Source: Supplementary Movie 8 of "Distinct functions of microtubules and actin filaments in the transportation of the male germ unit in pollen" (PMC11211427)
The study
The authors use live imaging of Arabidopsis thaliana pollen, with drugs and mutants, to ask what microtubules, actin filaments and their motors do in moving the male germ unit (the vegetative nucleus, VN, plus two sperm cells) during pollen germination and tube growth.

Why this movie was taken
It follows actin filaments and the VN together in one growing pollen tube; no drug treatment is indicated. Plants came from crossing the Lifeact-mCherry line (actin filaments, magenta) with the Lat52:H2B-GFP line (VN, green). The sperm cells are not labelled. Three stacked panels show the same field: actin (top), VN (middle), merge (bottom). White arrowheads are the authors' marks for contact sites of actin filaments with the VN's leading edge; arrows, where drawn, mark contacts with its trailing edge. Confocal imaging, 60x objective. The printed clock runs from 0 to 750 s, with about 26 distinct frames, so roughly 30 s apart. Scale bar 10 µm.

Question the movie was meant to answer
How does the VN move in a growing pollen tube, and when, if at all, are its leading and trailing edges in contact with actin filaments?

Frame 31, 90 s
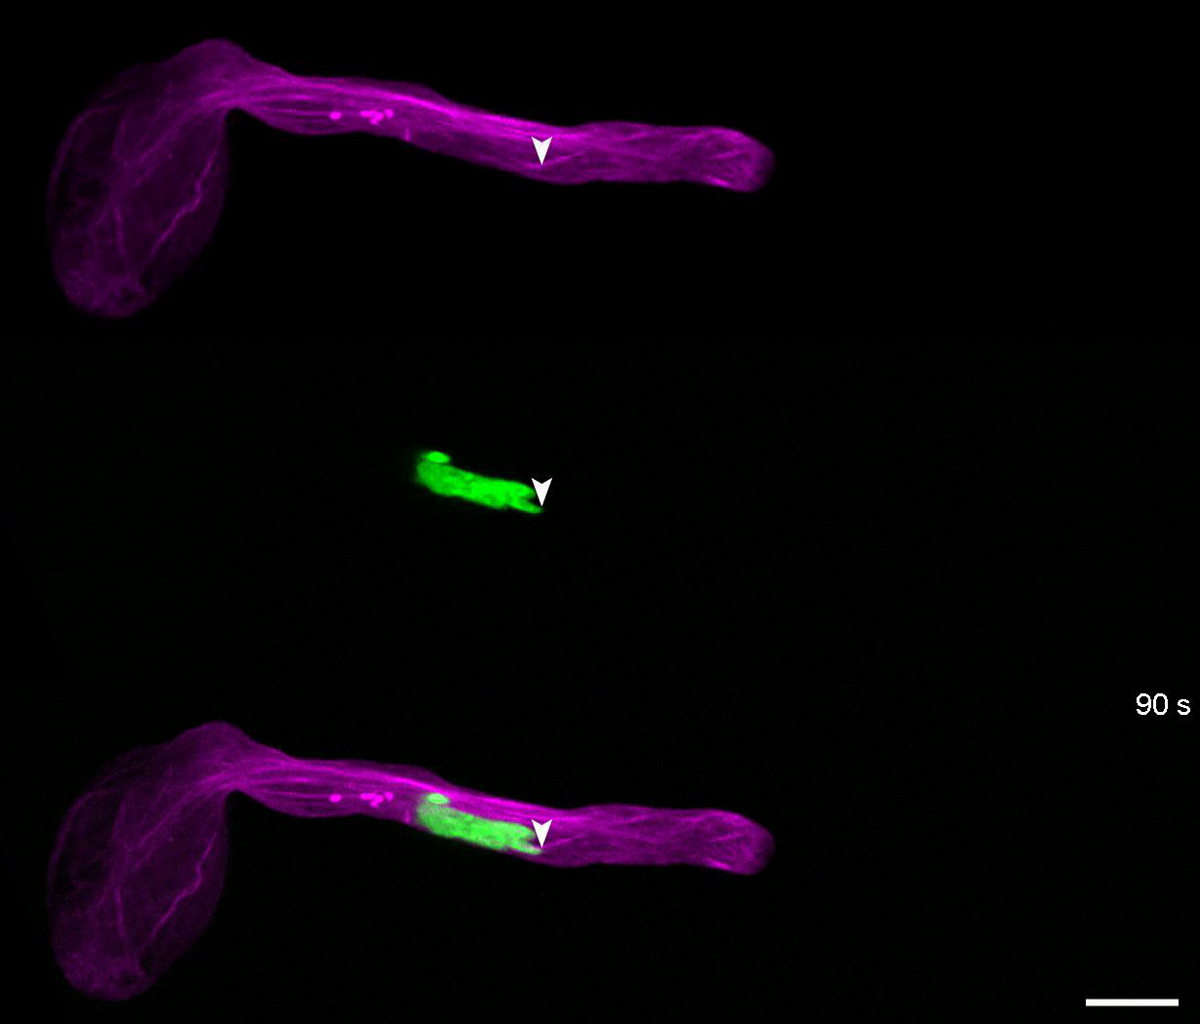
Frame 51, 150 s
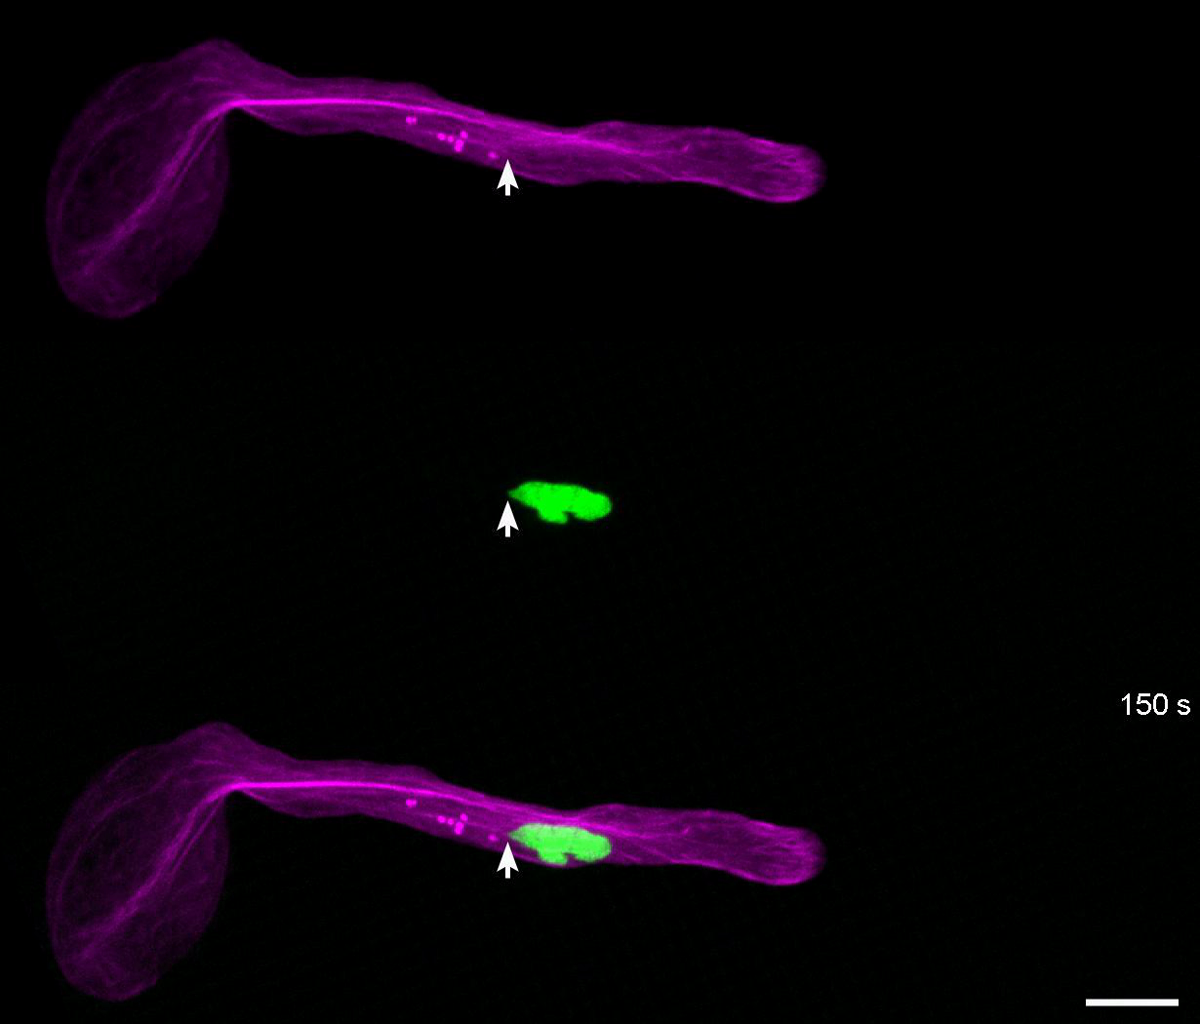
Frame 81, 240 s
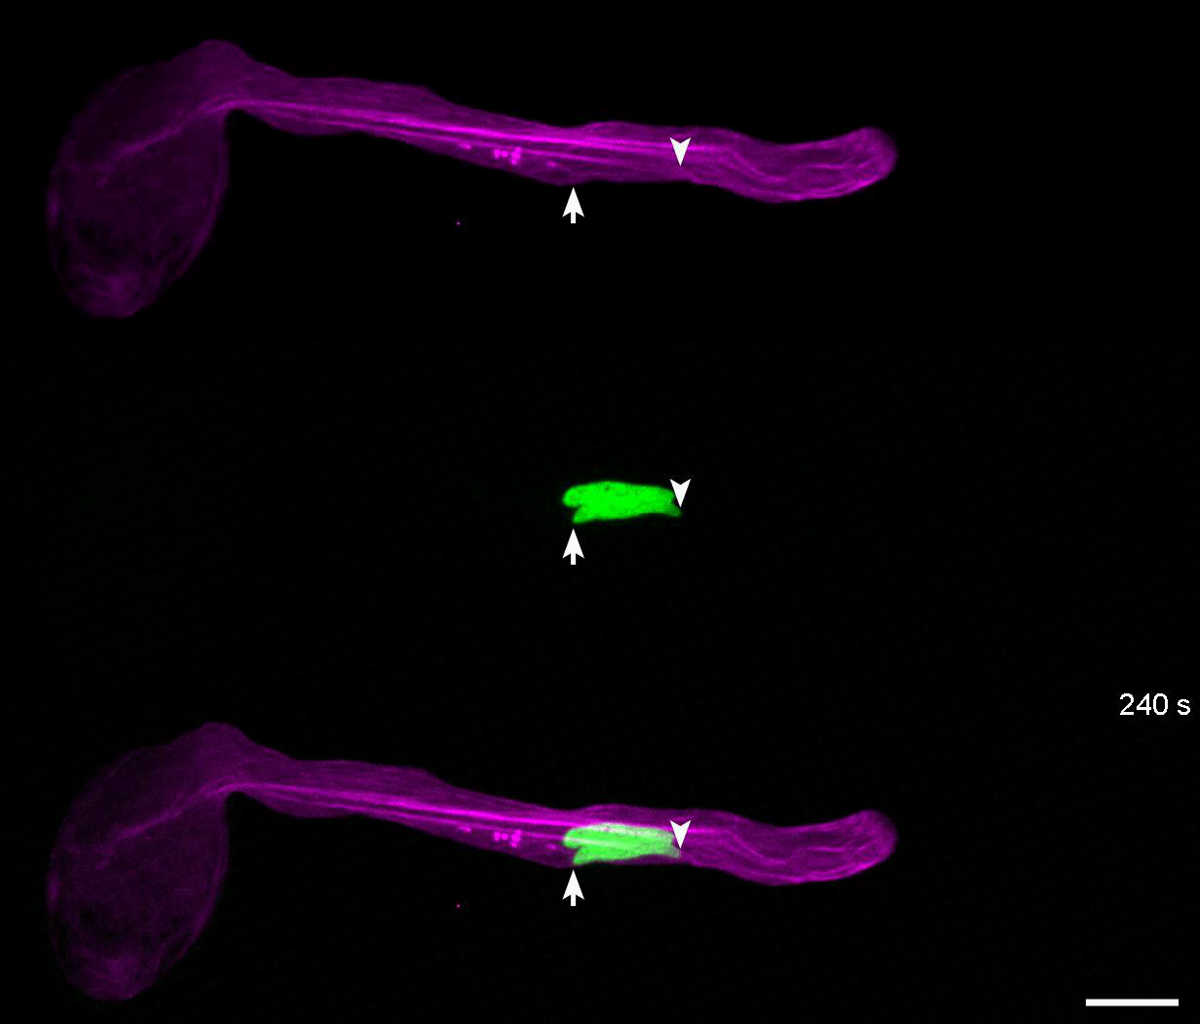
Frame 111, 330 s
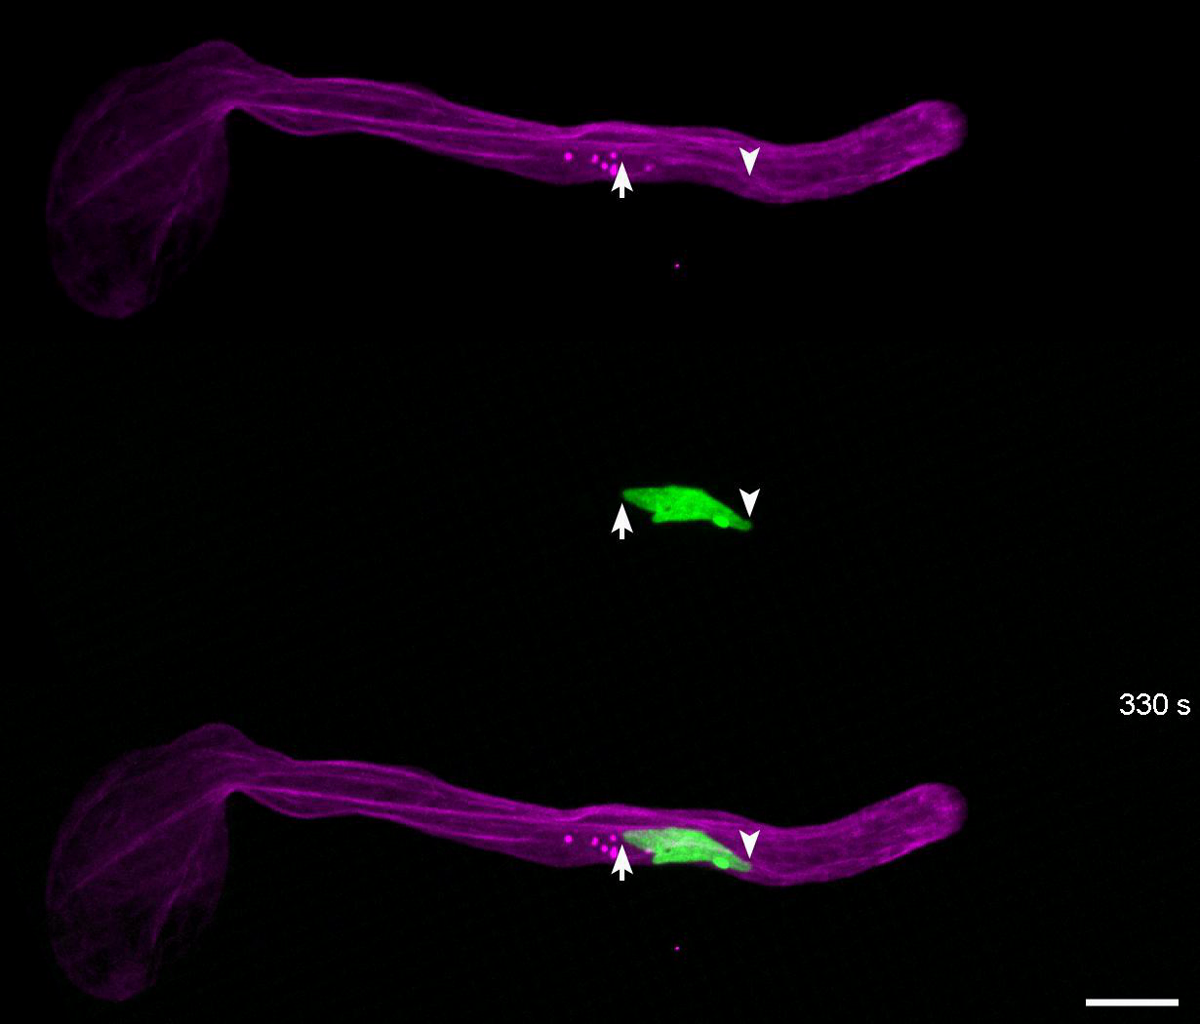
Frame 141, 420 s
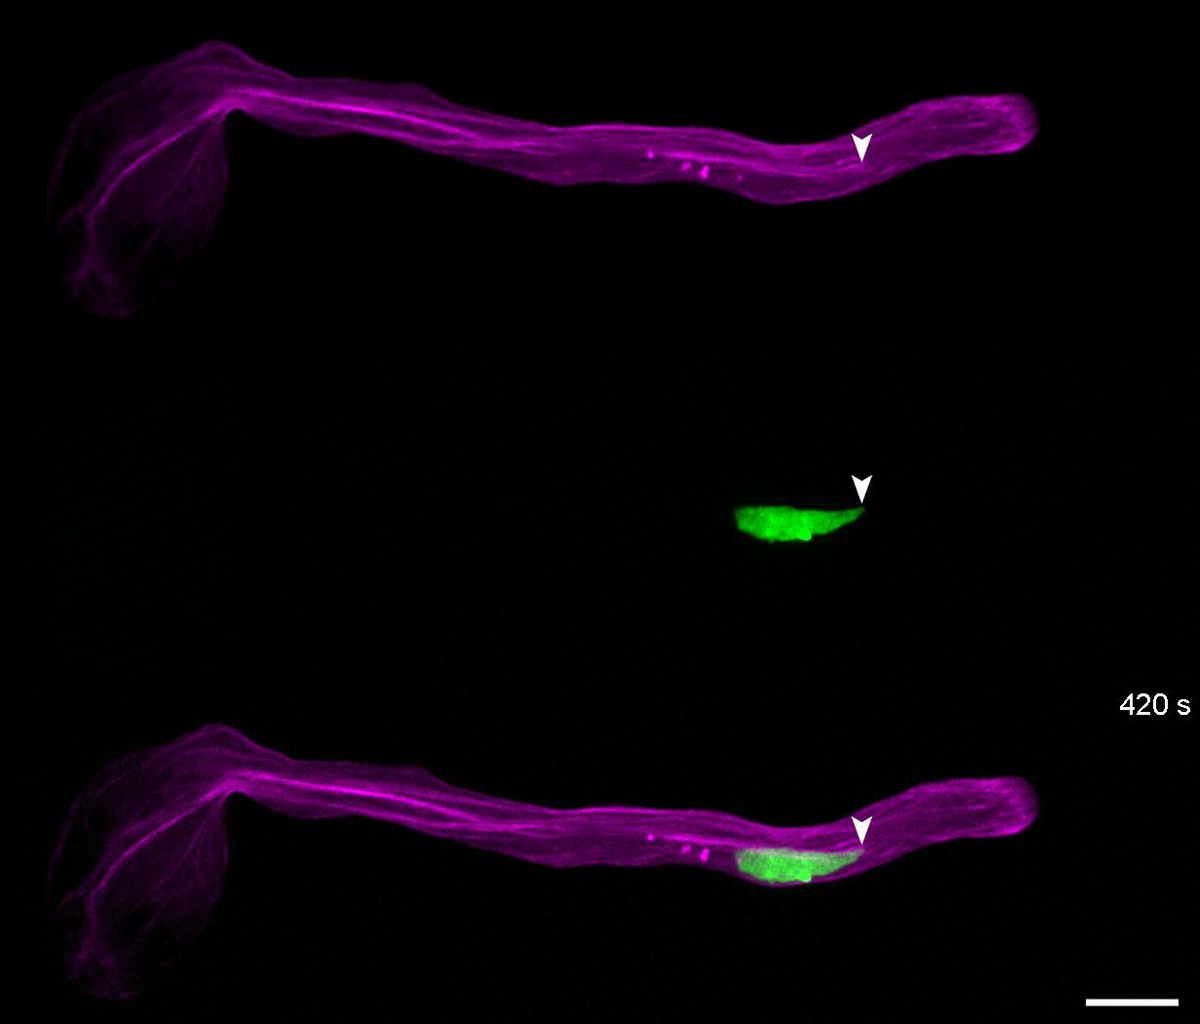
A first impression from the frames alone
A small H2B-dense body shifts along the VN and protrudes on a neck. A compact body, brighter for H2B than the rest of the VN, is beside the front at 30 s, near the rear at 60-90 s, on the flank at 300-420 s, at the front at 480 s and separated by a dim link at 510 s. It sits on a neck at 540 s, on one side of the front at 660 s, and a similar spot lies near the rear at 750 s. It therefore changes place relative to the nucleus without visibly merging. A nucleolus is an unlikely match because it is usually poor in H2B. Candidates are a condensed chromatin domain in a lobe, a micronucleus-like fragment tethered by envelope, or a fixed surface feature carried around as the VN rolls. Continuity across the gaps when it is not distinct is inferred.

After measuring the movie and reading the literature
A bright histone body shifts on pollen's nucleus
In 5 of 7 Arabidopsis pollen cells looked at, a small, histone-bright body sits on the vegetative nucleus, and in one growing tube it moved up to 17 micrometres ahead of the nucleus and came back.

The composition of this body cannot be settled here: there is no DNA, envelope or second histone label, and a tether was not found in the one movie with a long excursion. What is seen is the body and its movement.

In Movie 8 the vegetative nucleus carries a spot of about 1.5 by 1 um, brighter for H2B-GFP than its surroundings, at 17 of 26 times. It is at the front at 30 s, near the rear at 60-90 s, on the opposite flank at 330-420 s, at the front again from 480 s, joined by a dim link at 510 s, and beside the front at 660 s. At 9 times, including 150-270 s when up to a third of the nucleus is clipped, it cannot be resolved, and at 420 s there is a second bright spot. That it is one body throughout Movie 8 is inference, and a rolling nucleus could explain part of its path.

By cell, 5 of 7 show such a spot; Movie 5 and the upper grain of Movie 2 do not in the frames sampled. In 3 cells it is seen clear of the nucleus. In one, Movie 3, it is separate in 20 consecutive images, its gap grows to 17 um at 510 s and closes to contact by 810 s. A fixed mark cannot do that. Against persistence, the unclipped first image of Movie 3 shows no such body, and Movie 3 has further, dimmer foci on threads. Contact is regained; fusion is not shown.

Two readings of its nature stand about level. Published work finds no chromocentres in this nucleus by DNA staining (also), so a dense chromatin body would be unexpected. Equally, the LAT52-driven H2B-GFP is in every cell examined, so an inclusion made by the reporter would repeat just as well. A DNA stain and an envelope marker would decide. The force that moves it was not tested.

The authors print the body in Supplementary Fig. 7a, Fig. 3e and Fig. 4k but do not describe it in the passages I read. It bears on their question, since an arrowhead for the leading edge at 540 s lies by this body and not by the nuclear bulk. Searches found no description, but two key papers on vegetative chromatin could not be opened, and Fig. 6 was not viewed. The nearest paper opened is He 2019; what remains new is the body's live change of place, excursion and return.

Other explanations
1. Fixed mark on a rolling VN: fits the change of flank in Movie 8 and could explain much of that movie (~25% for Movie 8 alone); fails for Movie 3, where the body is up to 17 um away.
2. Overlapping or end-on lobe: against, bright outside the outline at 30, 510 and 540 s. For, the 60-120 and 300-420 s spots lie on the nucleus. ~10% for those times.
3. Different spots at different times (the first reader's refuting case): not excluded in Movie 8, with 9 of 26 times unresolved and a second spot at 420 s; against, Movie 3 followed over 20 consecutive images. ~25% for Movie 8.
4. H2B-GFP inclusion: all 7 cells carry the same reporter, so repetition does not count against it; the VN is reported to lack chromocentres. ~40% for composition.
5. Micronucleus with its own envelope: fits Movie 3's free stage and missing tether; the Movie 8 link at 510 s favours a lobe there. ~15%.
6. Sperm nucleus or nucleolus: reporter marks the VN, body too small; nucleolus is expected to be H2B-poor (established knowledge). Below 5% each.
7. Artefact of codec, clipping or bleed-through: below 2% for existence. Magenta at the body in Movie 2 has excess red/green 0.13-0.30 against 0.10-0.19 in the nucleus: higher at most times, but green is near clipping, so bleed-through is not separable and no microtubule enrichment is claimed.

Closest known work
Nearest opened: PMC6594752 (He 2019): Hoechst shows no chromocentres in the Arabidopsis VN, and H1 expression makes foci in late microspores. Same nucleus; differs because here an H2B-GFP-bright body is seen live, changing place and leaving the VN. No DNA stain here, so there is no contradiction yet.
PMC9770095 (Ichino 2022, opened by keyword): VN decondensed, chromocentres lost; no such body in the passages.
PMC7529407 (Moser 2020, opened by keyword): WT VN thin and stretched, wit12 VN rounder; no separable body in the passages.
PMC8062503 (Motomura 2021, opened by keyword): VN transport defects; no such body in the passages.
PMC4765795 (Zhou 2015): not opened, seen in searches only.
PMC4234600 (Merai 2014) and PMC2750062 (Schoft 2009): attempted, not in the open collection; foci in the VN reported there remain unchecked.
Left as new: the live change of place, excursion and return of the body.

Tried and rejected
Automatic contrast detector: maximum off the body at 4 of 17 times in Movie 8 (60, 300, 420, 750 s) and high values (up to 153) in Movie 5, where no persistent body is seen; it fails its control and is not used as proof. Component segmentation in Movie 8: always one component at threshold 50, replaced by a line profile. Tether in Movie 3: absent at 480-570 s; at 600 s only signal far behind, where a second dim focus lies; a faint link below display black is possible. Microtubule enrichment in Movie 2: not separable from bleed-through. An earlier draft said the detector missed 120 s and gave a higher median brightness ratio; both are corrected here.

